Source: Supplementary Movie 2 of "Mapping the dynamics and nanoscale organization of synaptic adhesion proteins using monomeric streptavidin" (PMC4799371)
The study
The authors label membrane proteins carrying a short biotinylated tag (AP) with a small dye-coupled probe, monomeric streptavidin (mSA, about 3 nm), and use it to follow synaptic adhesion proteins in cultured neurons and brain slices by super-resolution microscopy.

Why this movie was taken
It is an example of live single-molecule tracking (uPAINT) of the postsynaptic adhesion protein neuroligin-1. Dissociated hippocampal neurons (rat, most likely; 15 days in vitro) co-express AP-tagged neuroligin-1, the biotin ligase BirA-ER and the postsynaptic marker Homer1c-GFP. mSA-Atto 594 is added at very low concentration (1 nM), so only a few surface molecules are seen at a time. Red dots: single labelled neuroligin-1 molecules. White/grey: Homer1c-GFP, brightest at synapses; it looks the same in the first and last frames and may be a still reference image. Dotted yellow line: dendrite outline. One panel; 400 planes of 50 ms, 20 s in total, at 37 °C, oblique illumination. No clock or scale bar is visible.

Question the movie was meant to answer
Where are individual neuroligin-1 molecules on the dendrite surface, and how do they move in its different regions?

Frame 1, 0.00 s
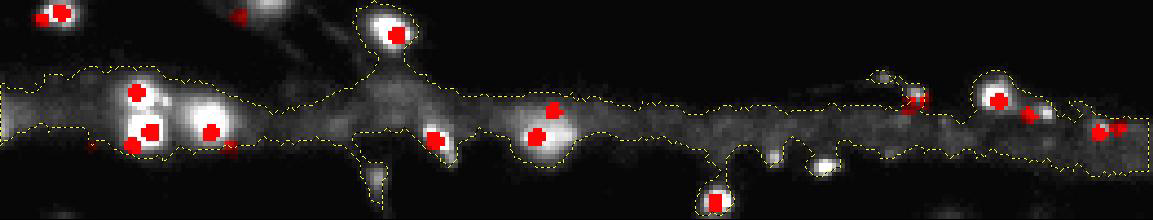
This dendrite carries excitatory synapses whose postsynaptic densities are marked by the scaffold protein Homer1c. Neuroligin-1 spans the dendritic membrane: outside, it binds presynaptic neurexins across the cleft; inside, it binds PSD-95, which connects through other scaffolds to Homer. From other work, the surface pool is known to exchange by lateral diffusion, with molecules wandering the shaft and slowing where these partners hold them. BirA-ER biotinylates the tag during secretion, and the probe, applied from outside, reports surface molecules only. Being monovalent and small, mSA should not crosslink neuroligin-1 and should enter the cleft readily. The movie thus tests whether synapses and extrasynaptic membrane impose different mobility.

At the start, most detected neuroligin-1 molecules already sit on or beside Homer1c accumulations, in the heads of spines and in large clusters overlying the shaft, some of which hold more than one molecule. Fewer lie away from the brightest clusters, including those in the close-up near small Homer1c spots or on dimmer shaft membrane. This fits synaptic enrichment, but one frame cannot separate trapped molecules from passing ones. Some Homer1c-positive protrusions show no molecule, which at 1 nM probe probably reflects sparse labelling rather than absence of neuroligin-1.

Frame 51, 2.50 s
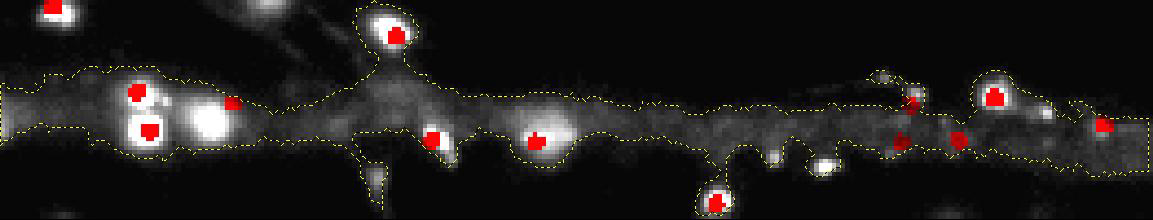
Neuroligin-1 now separates into a slow, confined population at synapses and a more transient one on the shaft. Over these 2.5 s, a molecule is seen in almost every exposure in each of several spine heads and in the two neighbouring clusters, shifting only slightly within the Homer1c area. That strengthens the case for trapping, probably by PSD-95 inside and neurexin across the cleft, although successive labelled molecules at one site could look similar.

On the shaft, most detections last only briefly and appear at new places, as expected if neuroligin-1 diffuses there. Confinement is not exclusive to bright clusters: one molecule stays beside a distal spine and is missing only in single exposures at 1.55 and 2.50 s, and a dim one beside a small, weakly Homer1c-positive spine holds its place almost throughout. Dimness alone therefore does not indicate fast diffusion.

At the large shaft cluster in the close-up, one molecule keeps an inner position in nearly every exposure, while a second appears at changing places around it, suggesting a trapped molecule beside a mobile or exchanging one. Disappearances cannot be read simply as escape, since dyes blink and bleach and new probes keep binding.

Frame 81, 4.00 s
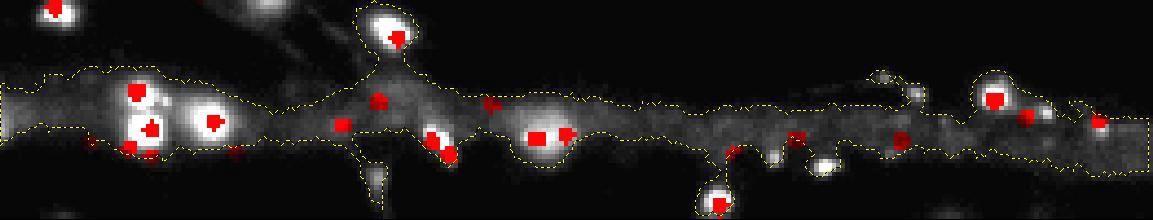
The synaptic population of neuroligin-1 stays trapped while most of the shaft population turns over. In the spine heads and the paired clusters, molecules remain within the Homer1c area for another 1.5 s, shifting only slightly. The synapse in the close-up shows this best: one molecule hardly moves, while on the neighbouring shaft others come and go, mostly lasting one or two exposures, consistent with rapid diffusion or fresh probe binding. A second molecule is seen at that synapse's edge in single exposures at 3.55, 3.85 and 4.00 s, each time near the same place. A border site that is briefly revisited, or one blinking molecule, would explain this; no arrival route is visible.

One dim molecule holds its position on the shaft throughout, away from any bright cluster, and the one between two distal spines is back from 2.55 s and stays, so its absence at 2.50 s was a blink. Neuroligin-1 can therefore also be confined outside obvious synapses, perhaps by small scaffold assemblies, endocytic sites or axonal contact.

At the large shaft cluster, a second position empties at 3.25 s and refills by 3.50 s, which blinking or exchange could explain.

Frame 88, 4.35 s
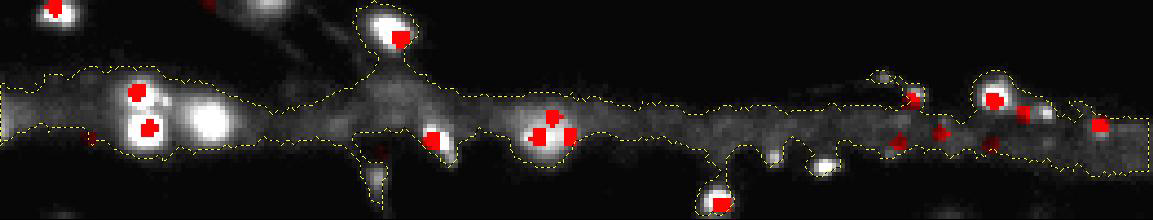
The mobile neuroligin-1 molecules on the shaft now separate more clearly from the trapped ones, because they move or vanish within a few exposures. Beside the spine in the close-up, one molecule appears to drift along the shaft and dim over 0.1 s, as free diffusion would predict, and another can be followed at the spine base from 4.10 to 4.20 s in modest steps. In other neurons, freely diffusing neuroligin-1 moves at about 0.15 µm²/s [PMC9083120], roughly 0.17 µm in one 50 ms exposure, so detections that appear much farther away are probably different molecules. By 4.30 s this patch has none, though blinking and bleaching prevent firm linking.

Meanwhile the molecules in spine heads and the paired clusters barely shift. At the large shaft cluster, two also hold their places while others come and go, which fits a trapped core plus transient visitors. The bright cluster beside the pair is occupied only intermittently, so dense Homer1c does not guarantee a lasting detection.

The border molecule at the close-up synapse is gone by 4.05 s. The dim shaft molecule remains confined, and from 4.25 s another stays near it.

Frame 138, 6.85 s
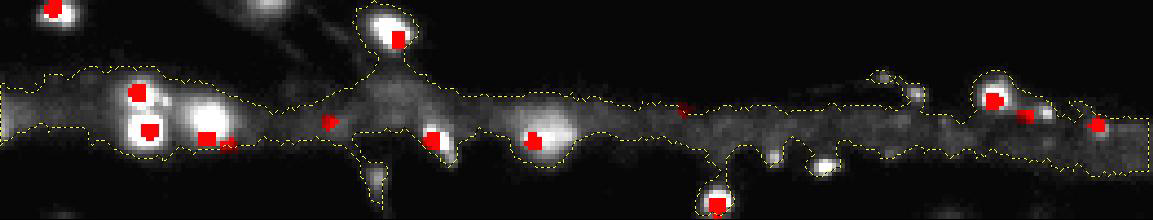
Neuroligin-1 remains trapped at most synapses, but one Homer1c cluster now shows it can move within or through a synapse. In the spine heads and the pair, molecules barely shift over another 2.5 s. The bright cluster beside the pair, empty at 4.35 s, has a molecule at its edge from 4.45 to 4.55 s, inside by 5.00 s, near its centre at 5.60 s, two molecules at 6.00 and 6.45 s, then one at the edge and a dimmer one just outside. The dimmer one keeps its place from 6.55 s, so the border can hold neuroligin-1 too. This could be local wandering or exchange with the shaft; no entry path is resolved.

In the close-up, one molecule can be followed beneath the spine for most of 4.40 to 4.90 s, wandering over less than a spine-head width. Detections then alternate between this side and a repeatedly revisited place on the opposite side. Slow or hindered movement at two favoured places fits this better than one fast molecule crossing the shaft. The dim, confined shaft molecule is gone by 5.55 s, through release or bleaching. Between two spines, however, a position blanks for one or two exposures at a time and is reoccupied, suggesting blinking.

At the large shaft cluster, only one molecule now persists; the second position is last held at 4.50 s.

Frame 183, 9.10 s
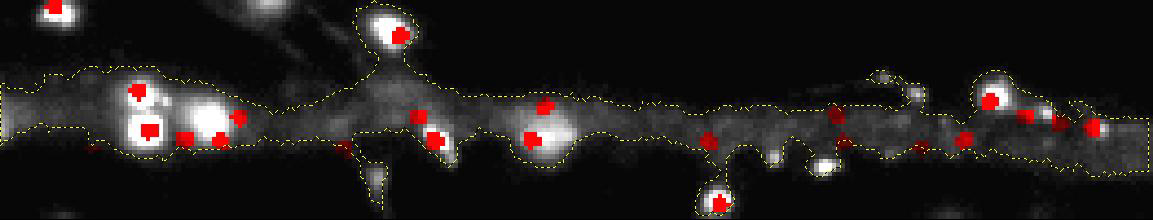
Neuroligin-1 behaves differently at neighbouring Homer1c clusters. In the close-up, the molecules in the paired clusters shift little for another 2.25 s, although the upper one blanks repeatedly from 8.15 s. The bright cluster beside them is again visited at changing positions: a molecule holds near its centre from 7.15 to 7.45 s and is there again at 7.60 s, the core is empty at 8.00 s, then detections follow its lower edge. By 9.10 s, two more molecules flank it. This supports movement or exchange there, perhaps because the molecules are on membrane around the density; the links between detections remain uncertain.

Another molecule sits at the lower paired cluster's outer edge almost without a break from 7.00 to 8.70 s, blanks, and is back from 8.90 to 9.00 s. A site used in this way favours blinking at a lasting border position over release.

The site beside the spine near the far end is empty from 8.10 to 8.45 s and refills at the same place, favouring blinking or local retention. Scattered shaft detections remain brief; their abundance at 9.10 s follows two sparse moments, so it shows turnover, not accumulation.

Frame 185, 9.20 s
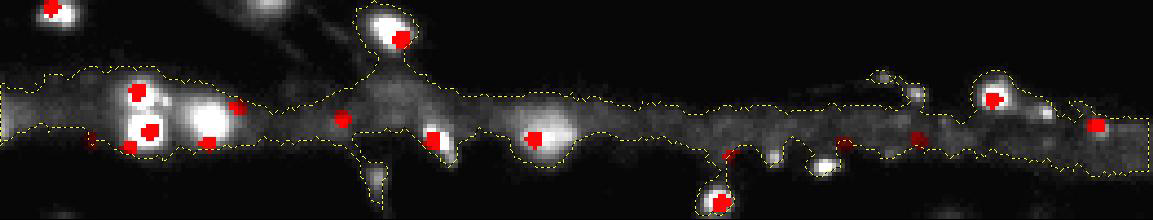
Two kinetic classes of neuroligin-1 coexist over just two exposures. Molecules in the spine heads and the lower paired cluster hardly move. The upper paired molecule shifts to its cluster's outer edge and is back by 9.20 s, as expected for bounded wandering within a trap, although localisation error could contribute.

Around the neighbouring bright cluster, three peripheral detections become two, then two again in a different arrangement. One lies just inside the lower border at 9.15 s, but none reaches the centre, which favours movement around the density. The far flank empties and refills at nearly the same place within 0.1 s, so blinking or a brief excursion is more likely than exchange.

At the large shaft cluster, the upper-edge molecule shifts sideways and is gone by 9.20 s, through escape or bleaching, while the inner one remains. Two dim detections on the distal shaft keep their places throughout, again showing extrasynaptic confinement. One dim detection appears at a spine neck, but spine entry is not shown.

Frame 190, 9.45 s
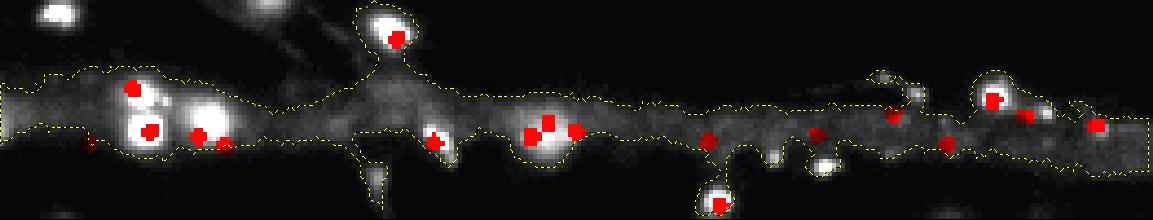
Neuroligin-1 stays trapped in the spine heads and lower paired cluster, while elsewhere individual molecules hold briefly, then shift or vanish. In the close-up, the upper paired molecule again wanders to its cluster's outer edge, consistent with bounded movement.

At the neighbouring bright cluster, one position on the lower border is occupied from 9.25 to 9.45 s, whereas the molecule on the far flank is lost after 9.30 s. A single detection near the centre at 9.35 s weakens my suggestion that movement stays around the density: the core is accessible, but does not retain neuroligin-1 visibly here.

The large shaft cluster keeps one inner molecule while short-lived detections appear around it, reaching three in total at 9.45 s, consistent with visitors passing a stable one. On the distal shaft, one dim molecule holds until 9.30 s; from 9.35 s a detection holds nearby, perhaps a hop between confinement sites, or a different molecule. The synapse outside the outlined dendrite loses its detection abruptly without prior displacement, favouring bleaching or blinking over escape.

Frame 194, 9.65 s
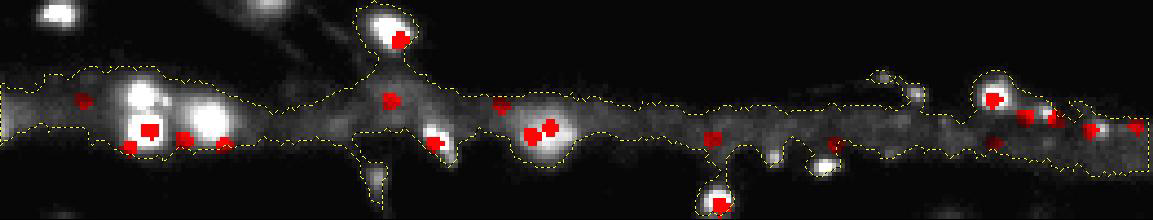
Neuroligin-1 now shows intermediate behaviour between fixed and freely moving. On the distal shaft, one dim molecule can probably be followed across all five exposures: it wanders toward the base of a small spine with bright Homer1c and stays nearby without entering, suggesting slow or loosely restricted diffusion. At the synapse near the far end, a molecule drifts off the Homer1c spot over 0.15 s and partly returns, as expected for bounded motion.

In the close-up, the lower paired molecule stays fixed, while the upper one holds its cluster's edge until 9.60 s, then vanishes without prior displacement, favouring bleaching or blinking. Detections alternate between the lower cluster's border and membrane just outside. The outer one is always much dimmer, and both were present together at 9.20 s, so two blinking molecules at separate sites are more likely than one hopping between them.

The neighbouring bright cluster loses its lower-border detection after 9.55 s, while the one at its far flank stays; another appears between the clusters, perhaps an escape.

The large shaft cluster holds two recurrent inner positions from 9.55 s, while its third detection disappears after 9.50 s.

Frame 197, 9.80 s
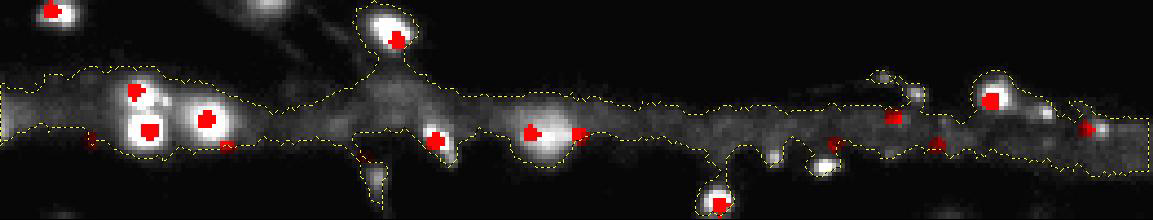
Retention sites for neuroligin-1 reveal themselves by being reoccupied. The outlying synapse and the upper paired cluster each regain a molecule at 9.80 s, the latter at the same outer edge it held before. This favours blinking over bleaching or escape, although fresh probe binding remains possible. The lower paired molecule and those in the spine heads stay put.

In the bright cluster beside the pair, a molecule is near the centre at 9.70 s, missing at 9.75 s and nearby again at 9.80 s, while another holds the lower far flank throughout. I therefore understated retention in this core and border.

At the small Homer1c spot in the close-up, one molecule drifts outward until 9.75 s, then moves slightly back, again suggesting a loose tether. Between that spot and the larger spine head, a second molecule stays until 9.75 s, then vanishes without clear displacement. Two distal-shaft positions also empty and refill, supporting extrasynaptic confinement. The large shaft cluster keeps only one inner molecule after 9.65 s; a newcomer at its edge has no visible arrival path.

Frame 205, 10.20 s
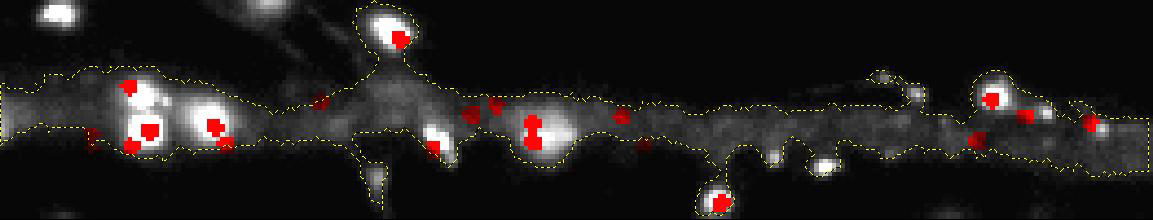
Neuroligin-1 explores a bounded area within the close-up synapse while the neighbouring shaft membrane turns over quickly. The molecule there shifts across the Homer1c spot by 9.85 s, is missing at 9.95 s, returns by 10.00 s, and lies at the outer border by 10.15 s. A dim detection on adjacent shaft coincides with its absence, so a brief excursion is possible, but a blink plus a second molecule seems likelier.

Shaft detections are not all fleeting: one beside the large cluster holds from 9.95 to 10.05 s, and two beyond it keep their places from 10.00 s, suggesting transient extrasynaptic confinement. The large cluster alternates between one and two inner molecules at its recurrent positions, while the edge newcomer vanishes after 9.80 s.

In the bright cluster beside the pair, the core repeatedly empties and refills while the far-flank molecule stays, favouring blinking at a retention site. The detection between the distal spine head and small spot likewise returns from 9.95 s, so its earlier loss need not have been escape.

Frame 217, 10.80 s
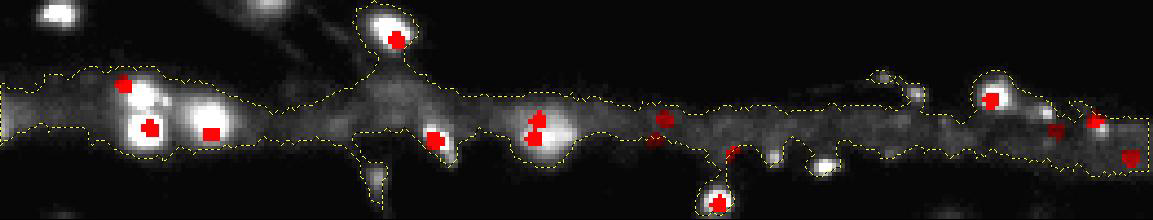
Neuroligin-1 on the shaft beside the spine in the close-up explores membrane rapidly, while the molecule in that spine's head hardly moves. One detection can tentatively be followed from the upper shaft at 10.30 s toward the lower edge by 10.40 to 10.60 s. It is missing at 10.70 s, and another appears near its starting place at 10.80 s; steps this long make a change of molecule quite possible. Of the two shaft detections I called confined, the upper one has therefore probably moved, and only the dim lower-edge one recurs near its place.

At the spine base, a detection lies on one side of the neck at 10.30 s and the other at 10.40 s. The sequence repeats at 10.70 and 10.80 s. Both sides were occupied together at 9.85 s, so two retention sites flanking the neck explain this better than one molecule sweeping past; none is seen entering.

The outlying synapse repeatedly loses and regains its molecule, strengthening the case for blinking. In the bright cluster beside the pair, the border detection holds until 10.55 s, one appears in the core at 10.60 s, and the border is occupied again at 10.65 s, which favours two blinking positions over inward movement.

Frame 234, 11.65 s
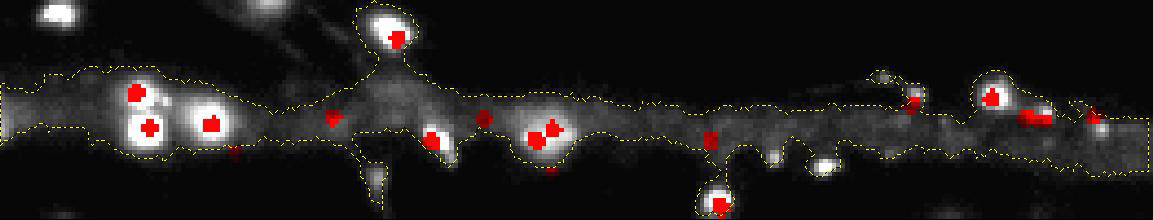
Neuroligin-1 is held at two neighbouring sites beside the small Homer1c spot near the distal spine head in the close-up, one under the spot and one toward the spine. Each is occupied alone at some moments (10.95, then 11.10 and 11.50 s), and both at 11.20, 11.35 and 11.65 s. This favours two blinking molecules, although one hopping within an exposure could look similar.

At the other small spot, a molecule moves outward by 10.95 s, returns onto Homer1c from 11.20 to 11.50 s, and lies outward again at 11.65 s, as expected for a loose tether. On the opposite shaft edge, one molecule holds from 10.80 to 11.00 s and others pass in single exposures; none is left by 11.35 s, so residence there is short.

The lower paired cluster's outer border is occupied off and on from 10.90 to 11.50 s, at the place used since the first exposure, while the upper paired molecule moves inward from its edge. On the shaft, a molecule below a spine neck shifts but does not enter. The small, weakly Homer1c-positive distal spine, occupied for most of the first 3.9 s, holds a dim molecule again at the same place from 11.40 s, so this site can retain neuroligin-1 although the arrival is not seen.

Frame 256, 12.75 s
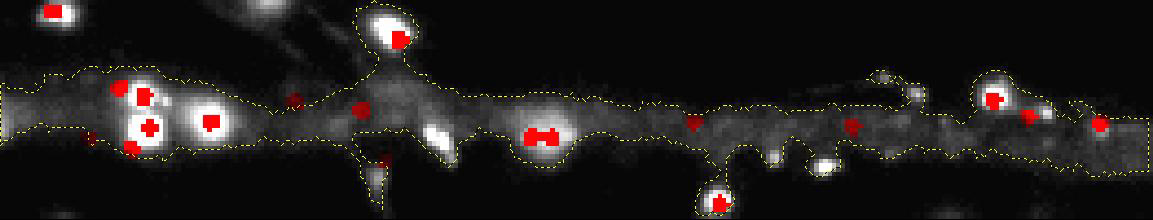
Neuroligin-1 reoccupies particular places at the cluster borders while most nearby shaft membrane is visited only briefly. In the close-up, the lower paired cluster's outer border and a dim position at the dendrite edge are occupied at 11.85 s, empty at 12.00 s, and both occupied again at 12.75 s. This favours blinking at retention sites over chance return; a shaft detection at 12.40 s lasts just two exposures. The core beside the pair is occupied in most exposures, so it retains neuroligin-1 better than I suggested.

At a spine with a persistently occupied head, the two places flanking the neck entrance are used repeatedly, and both at once at 12.05 s, so retention beside the neck fits better than one exploring molecule. A detection farther away at 12.75 s may be separate; none is captured by the head. The newly occupied small distal spine holds its molecule until 12.20 s. From 12.25 to 12.30 s a detection appears on the shaft below it, so an escape is possible, but bleaching plus a passing molecule would look the same.

At the farthest small Homer1c spot, inner and dimmer outer positions are occupied together at 11.85 s, so two molecules could explain my "loose tether".

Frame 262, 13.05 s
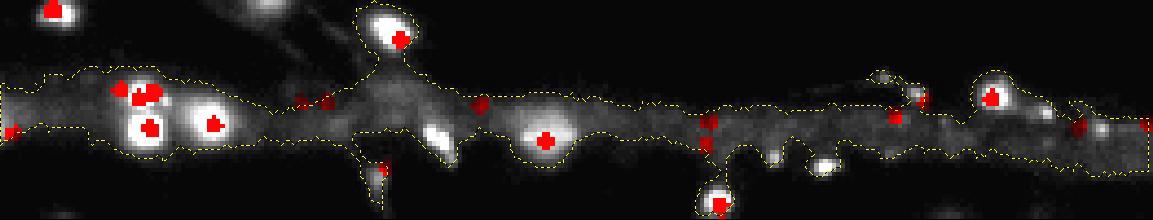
Neuroligin-1 at most synapses stays within a small area through interruptions of one to a few exposures. In the close-up, the upper paired cluster empties at 12.80 s and refills at 12.85 s, while its outer-edge site blanks only at 12.90 s; blinking explains such gaps better than exchange. The neighbouring bright core is empty from 12.80 to 12.90 s. A detection then appears between the clusters, and at 12.95 s the core and its lower border are both occupied, so entry from the shaft is possible but unproven.

On the shaft, a dim molecule drifts slowly along the edge beside the large cluster from 12.85 to 13.05 s, whereas distal-shaft detections scatter almost every exposure. At the large cluster, two inner positions twice give way to a single one between them, so two close molecules may sometimes be localised as one.

At the farthest small spot, one molecule slips gradually off Homer1c, returns at 13.00 s, then a dimmer detection lies farther away, which revives the loose-tether reading.

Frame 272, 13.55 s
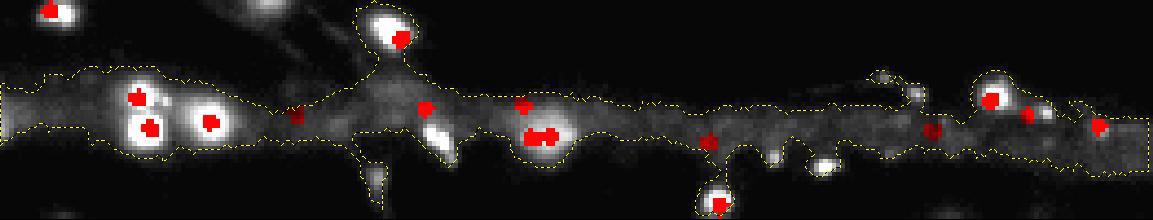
Neuroligin-1 at the elongated Homer1c cluster beside the branched spine now appears interrupted rather than steadily present. A molecule that was there in almost every exposure for the first 12 s is missing at 13.00 to 13.05 s, back at the inner edge from 13.10 to 13.45 s with one gap, and missing again at 13.50 and 13.55 s. Such short gaps at an unchanged place favour blinking. A bright detection on adjacent shaft at 13.55 s could be an escape, but it lies far away for a single exposure and may be another molecule.

In the close-up, the upper paired cluster's outer-edge and inner sites are all occupied at 13.05 s, all empty at 13.10 s, then only the edge until 13.20 s, both at 13.25 s, and afterwards only the core. Their co-occupancy makes independent blinking likelier than inward movement. The lower paired molecule stays fixed while another shifts toward the dendrite edge, disappears and returns at 13.40 s.

A dim molecule remains at a spine's neck base almost throughout, without entering the occupied head, so this membrane can hold neuroligin-1. At the farthest small spot, a dim outer detection lasts until 13.25 s and a brighter one appears on Homer1c from 13.45 s, which may not be the same molecule.

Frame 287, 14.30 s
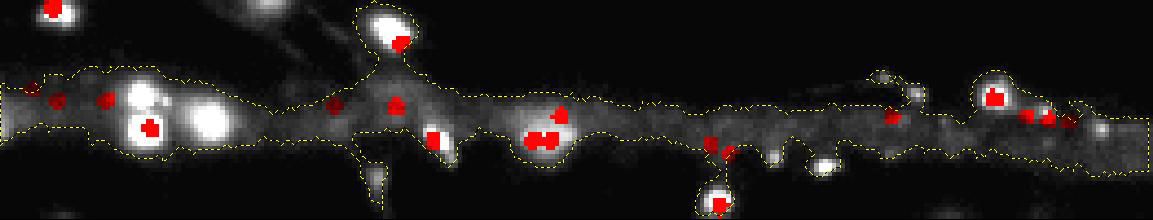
Neuroligin-1 is held again at a synapse after a short gap. In the close-up, the elongated Homer1c cluster is reoccupied at its inner edge by 13.60 s, while a separate molecule is still on the nearby shaft, so the earlier gap need not have been an escape; the site then stays occupied to 14.30 s apart from one exposure. A dim molecule on nearby shaft also holds its place from 13.65 s onward, while brighter detections between them come and go.

On the shaft beyond the paired clusters, one dim molecule can tentatively be followed toward them from 14.05 to 14.15 s and lies just outside the upper one at 14.25 and 14.30 s, without entering. Another, farther off, shifts back and forth from 14.10 s, so lateral movement here has no preferred direction, as diffusion predicts. The upper paired cluster is empty from 13.90 s except for one exposure, while the lower one keeps its molecule.

At the large shaft cluster, a third molecule shifts around the upper part from 13.75 s, remaining mobile beside the two inner positions; its entry is unresolved. The farthest small spot is empty from 13.85 s, through bleaching, blinking or departure.

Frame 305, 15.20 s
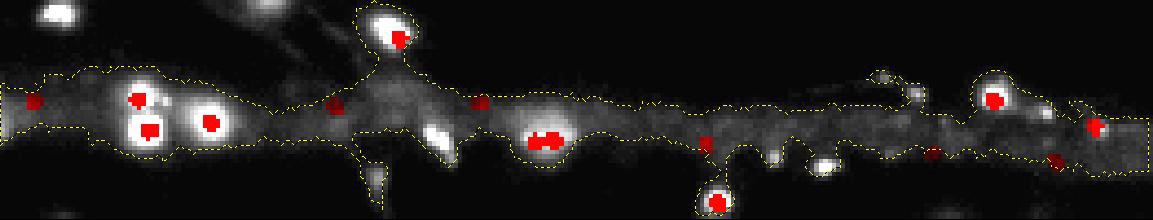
Neuroligin-1 reappears at three Homer1c clusters that had lost their molecules. The upper paired cluster and its bright neighbour each flash once near 14.5 s and are both refilled by 14.90 s. The neighbour's molecule then barely moves, whereas the upper paired one visits its cluster's edge and comes back. No approach from the shaft is seen, so recovery from a dark state or fresh probe binding explains this as well as recapture.

In the close-up, the farthest small spot is reoccupied in isolated exposures at 14.40, 14.55, 14.85 and 14.95 s and again at 15.20 s, always near the same place, as expected for a blinking molecule held there. The site under its neighbour alternates with a dimmer position just outside. Both were occupied at 14.30 s and are again at 14.85 s, so two molecules are more likely than one hopping.

The elongated cluster keeps its molecule through several short gaps until 15.15 s. Nearby, the dim shaft molecule has now held for about 1.5 s, as has the one at the spine-neck base for the whole interval, strengthening the case for extrasynaptic retention. A second detection reaches into that neck at 14.90 and 15.00 s, but no capture follows. The large cluster loses its mobile third molecule by 14.45 s.

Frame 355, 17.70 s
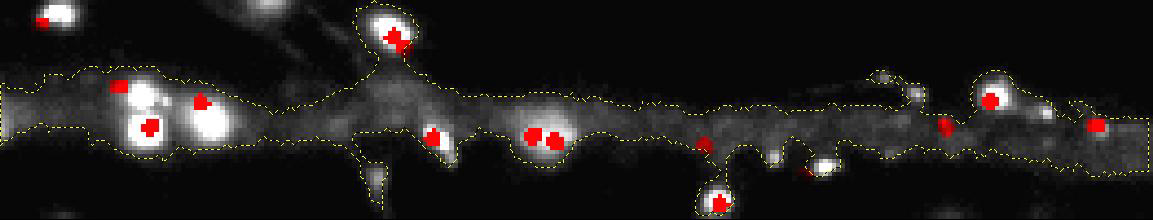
Neuroligin-1 is held at several borders and shaft sites for about a second or more. The elongated Homer1c cluster's inner edge is occupied in about three quarters of exposures, with gaps of one or two, so the same retention site is blinking or being refilled rather than newly captured.

In the close-up, a shaft molecule moves away from the paired clusters and stays at the far end of the shaft on and off until 16.35 s. From 16.40 to 17.50 s a detection holds nearer them, then is gone; the distance between the two in a single exposure makes a different molecule likelier than one pausing. The upper paired cluster regains a molecule mainly at its outer edge from 16.80 s, with its core occupied once at 17.05 s. At the bright neighbour, a molecule holds the lower far flank almost without a break from 16.50 to 17.50 s while the core is mostly empty, so the border retains neuroligin-1 there. The lower paired molecule stays fixed.

A small spine with weak Homer1c is occupied repeatedly from 16.75 to 17.30 s, so even a modest scaffold may hold neuroligin-1 briefly. The large spine head on the branched spine shows a second position at 16.55 and 17.10 s. The spine-neck molecule is absent from 15.40 to 15.85 s and returns to the same place; no transfer into the head is seen.

